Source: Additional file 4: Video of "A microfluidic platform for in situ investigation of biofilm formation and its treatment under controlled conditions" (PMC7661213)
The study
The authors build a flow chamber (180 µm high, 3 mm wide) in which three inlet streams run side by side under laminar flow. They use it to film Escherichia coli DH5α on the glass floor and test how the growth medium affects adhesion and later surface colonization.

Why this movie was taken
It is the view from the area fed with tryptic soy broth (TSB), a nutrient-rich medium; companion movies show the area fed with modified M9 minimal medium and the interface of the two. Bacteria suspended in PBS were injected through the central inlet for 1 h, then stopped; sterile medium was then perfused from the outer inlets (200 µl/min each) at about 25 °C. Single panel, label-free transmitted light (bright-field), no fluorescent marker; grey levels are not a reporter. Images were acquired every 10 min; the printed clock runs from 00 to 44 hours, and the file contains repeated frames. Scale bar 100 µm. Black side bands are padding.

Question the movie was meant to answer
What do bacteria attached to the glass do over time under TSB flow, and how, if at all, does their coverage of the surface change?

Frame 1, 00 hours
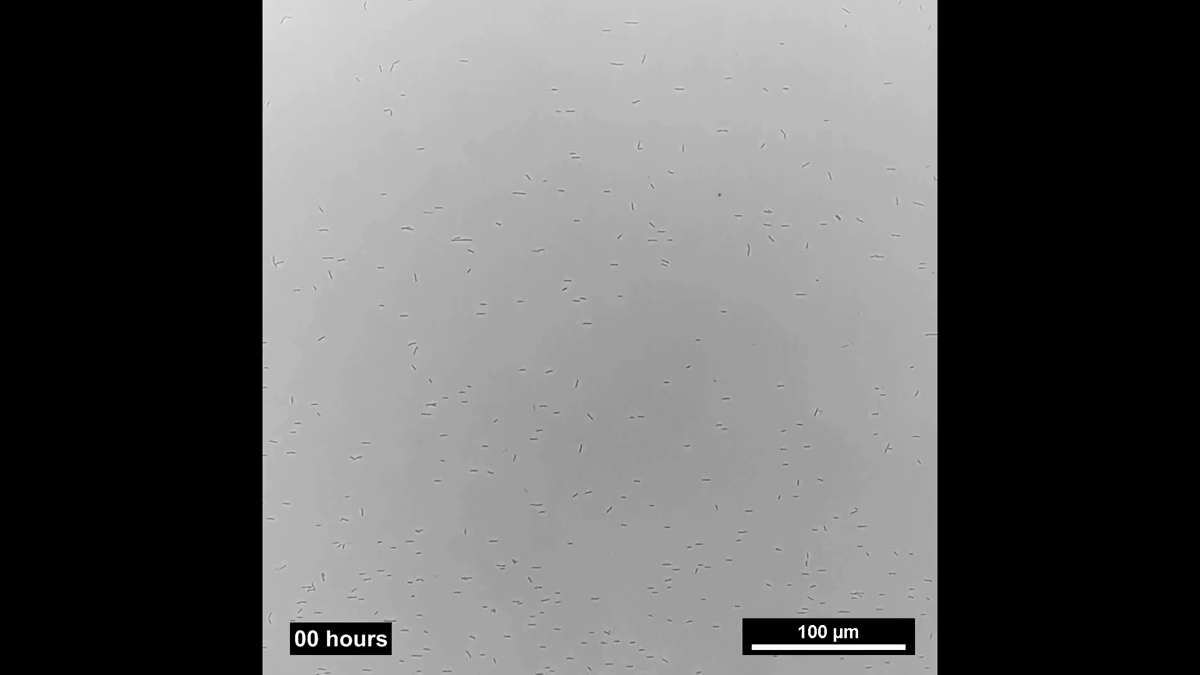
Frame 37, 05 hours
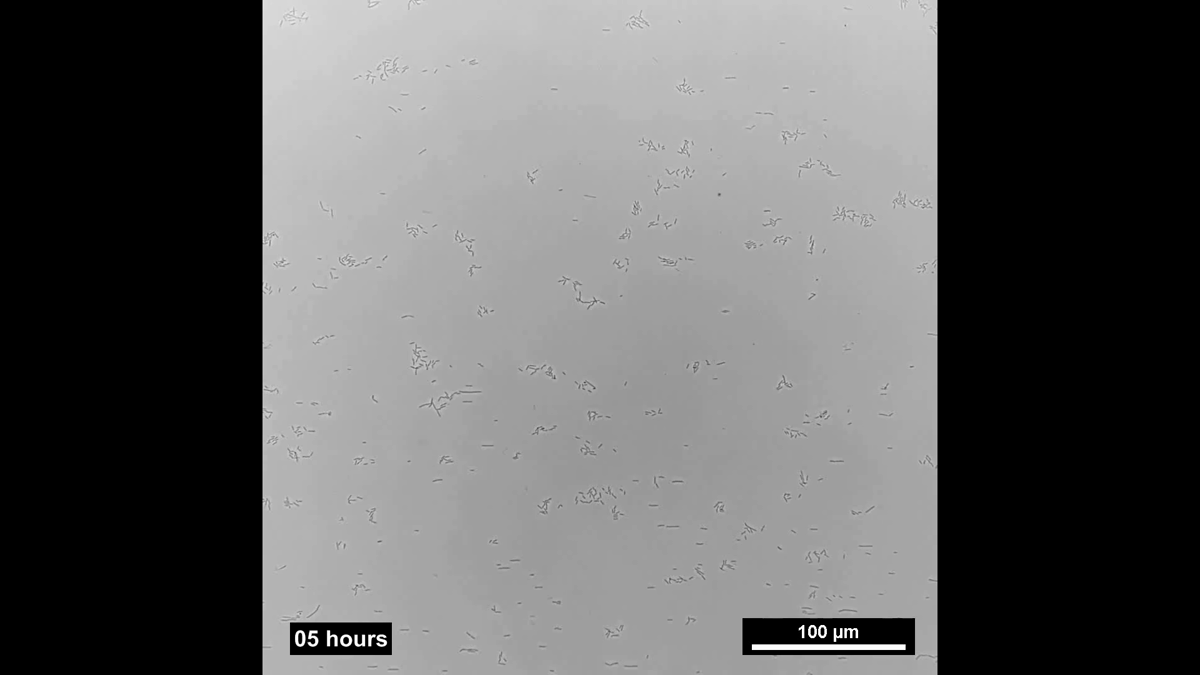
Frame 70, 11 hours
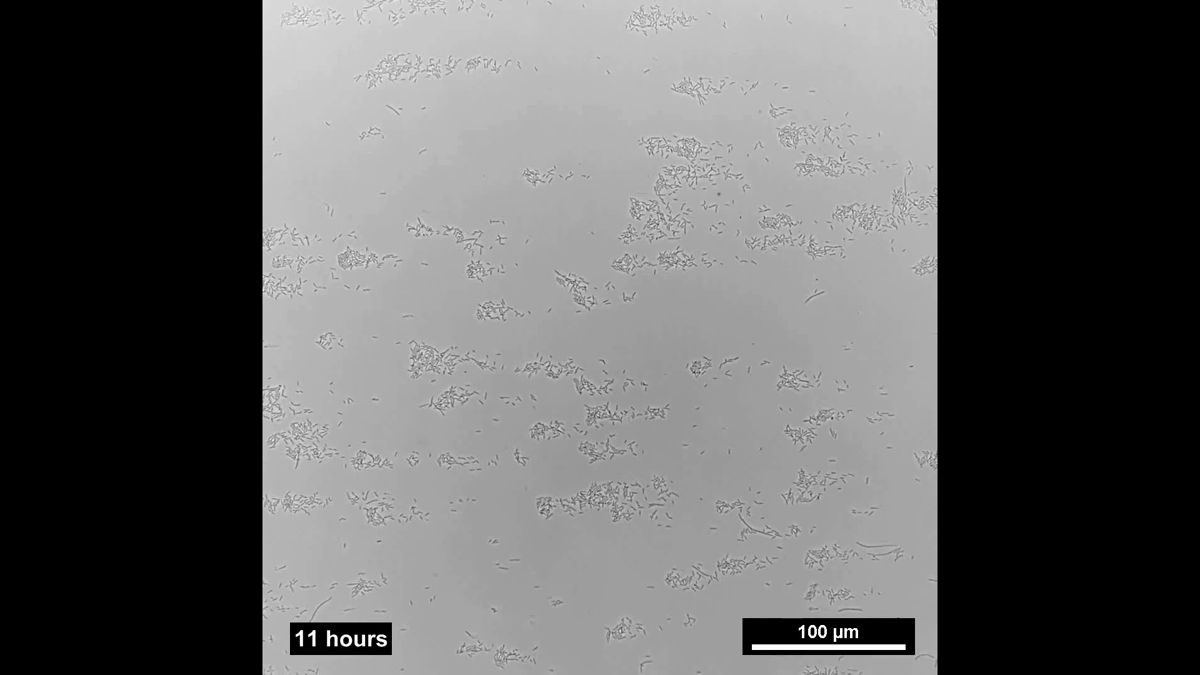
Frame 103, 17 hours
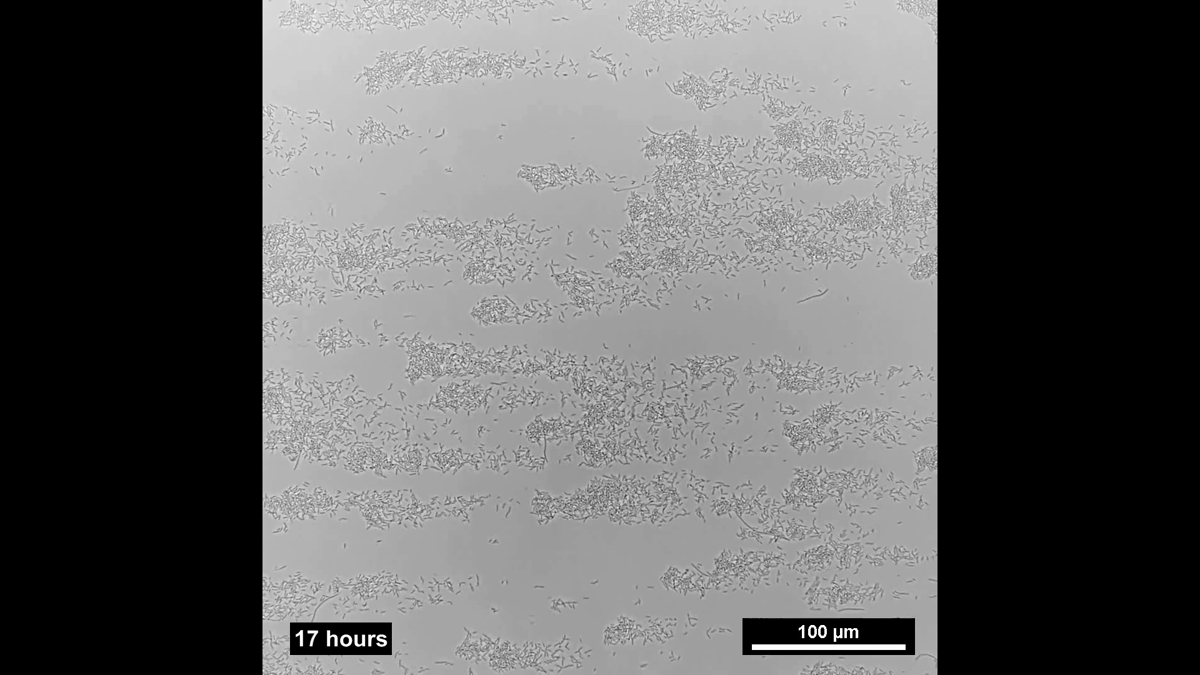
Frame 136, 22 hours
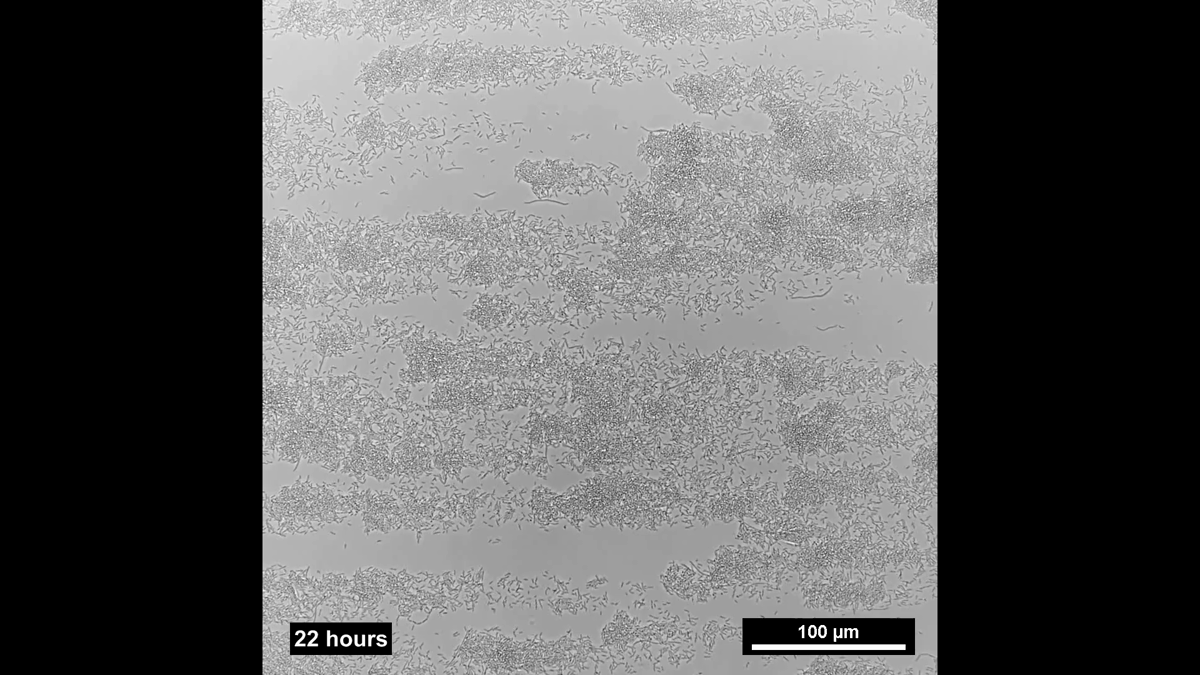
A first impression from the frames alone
Founders lying across or oblique to the flow seem to make colonies more often than founders aligned with it. Seen in the close-up: several oblique or bent rods at 00 hours lie where microcolonies stand by 05-08 h, whereas several rods aligned with the presumed flow vanish or stay single. There are exceptions, and identity between frames is by position only. Inference: a rod held across the flow must be anchored along its length or at several points, while an aligned rod may hang from one pole and lose its free daughter. Initial angle would then be a visible proxy for adhesion that predicts lineage success. The notes raised the mechanism only as a possibility; the time-zero angle can test it.

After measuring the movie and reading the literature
Bacteria lying across the flow found more colonies
In one film, 28 of 78 E. coli cells that sat at an angle to the current built a colony within about 5 hours against 18 of 171 lying along it, which were more often washed away or lost their downstream half when they divided.

A bacterium growing on glass under a current founds a colony only if its daughters stay. The first reader suspected that founders lying across the flow do better than those along it. In this movie that is correct. Of founders within 10° of the flow, 82 of 171 left a surviving lineage at 5 h and 18 made a colony; at 20° or more, 64 of 78 survived and 28 made a colony. Descendant number rises with angle. The link survives controls for position, length and density, runs the same way in every quadrant, holds for isolated founders, and appears without lineage tracking, while mirrored null positions give nothing. It is a bias, not a rule: 50 of 78 oblique founders had no colony by 5 h.

It does not repeat strongly. MOESM5's TSB half gives a weak correlation in its first cohort and none later; MOESM3, where nearly every cell stays attached, gives none. Those fields are denser or start differently, but that is an excuse, not a test. No second sparse TSB field is available.

The mechanism can be partly tested. Aligned rods lengthen from a steady upstream end (208 of 250 growth steps), and when they suddenly halve the upstream end stays in 29 of 32 cases. The same is seen in aligned rods of both other movies (103/118, 111/143, 55/63). Straight oblique rods keep their angle rather than swinging, and example panels show them bending, dividing and keeping daughters. This fits one upstream anchor versus several. Against it, a looser selection shows oblique rods also growing mainly downstream (60% of steps vs 83%), the contrast is slight in MOESM5's TSB half, and MOESM3 shows no difference in halving rate by angle. Bent oblique rods leave the analysis, so part of the contrast is selection. Anchors are unseen, and general adhesion strength remains a serious rival.

The source paper reports that retention of newborn cells, not growth, sets colonization, but only as totals per field; I found no passage on orientation. Fig. 4a holds one compatible example without comment. Stronger old-pole adhesion in E. coli is known, as is asymmetric attachment of dividing cells under flow, in a study where two-pole-attached cells were the non-dividers. What remains as new is the count tying initial angle to lineage fate. The search covered open papers only, and the nearest idea, Caulobacter curvature, could not be opened. Flow reversal and a sparse repeat would decide it.

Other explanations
1. Overall adhesion strength rather than geometry: strongly stuck cells hold any angle and also keep daughters. FOR: angle predicts plain survival too (64/78 vs 82/171). AGAINST as a full account: some aligned cells stay in place for hours yet lose the downstream part. The movie cannot fully separate this from the best explanation. About 25%.
2. Aligned founders dead, dormant or loosely settled at time zero. FOR: some aligned singles hardly grow (kymographs), and early loss is greater (22% vs 6-7% gone by frame 9). AGAINST: aligned rods on average elongate no slower than straight oblique ones (0.041 vs 0.024 per frame, the latter biased low by bending), and the gap remains among cells alive at frame 12. About 5%, likely a minor contributor.
3. Position, crowding or label stealing. AGAINST: tile permutation, isolated founders, window counts, mirrored null. Under 2%.
4. An oblique rod catches more drifting cells. AGAINST: panels show growth in place. New arrivals occur but were not counted by angle, so this is untested. About 3%.
5. Length: longer founders are nearer division. AGAINST: mean length is equal across angle bins (8.8-9.2 px) and is in the fit. Length does predict colony size on its own. Under 2% as the cause of the angle effect.

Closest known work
Nearest opened: PMC11263347 (Hubert et al. 2024), passages on pole, daughter, orientation, alignment. Same: E. coli on a surface under flow, dividing cells asymmetrically attached (old pole moves about half as much as the new), attachment differs between cells. Differs: no angle-to-flow or per-founder colony outcome in those passages, and it links two-pole holding with NOT dividing, whereas here many angle-holding founders divide and found colonies. 
PMC5856753 (Duvernoy et al. 2018), passages: E. coli adheres more strongly at the old pole, shaping microcolonies. Same: polar adhesion. Differs: microcolonies between glass and agarose; no founder fate under flow in those passages.
PMC6274349 (2016), passages: long filamentous E. coli align within about 10° of flow; fimbriated ones buckle, non-fimbriated stay straight and aligned. Same: stronger adhesion gives bent geometry. Differs: filaments, no lineage outcome.
Persat et al. 2014 (curved Caulobacter, colonization in flow; cited within PMC5856753): not openable, not returned by search. From memory only, the nearest idea: cell geometry under flow helps a daughter stay. A lead, not a test.
Left as new: the count linking a founder's time-zero angle to survival and colony founding.

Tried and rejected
First tracker gave no output; the filter was replaced. First mechanism script crashed after measuring and was rerun. Drift from one dark particle is under 1 px to frame 37; the frame 53 value jumped by several px, probably nearby growth, and was not used. Left vs right tilt among oblique founders: survival 77% vs 85%, colonies 40% vs 35%, not tested further. A strong repeat in MOESM5 was sought and not found: TSB first cohort rho 0.16-0.23 but survival and colony contrasts not significant by Fisher (p 0.30, 0.43); later TSB cohorts rho 0.05, -0.15, 0.11; M9 half mostly null, with only 5-17 oblique founders per isolated cohort. MOESM3: no association. Upstream-end retention did not hold for rods at 10-30° in MOESM5 (4 of 12 and 4 of 8 halvings). MOESM2 and MOESM6 were not opened: minutes-long streamer and antibiotic movies cannot test colony founding.

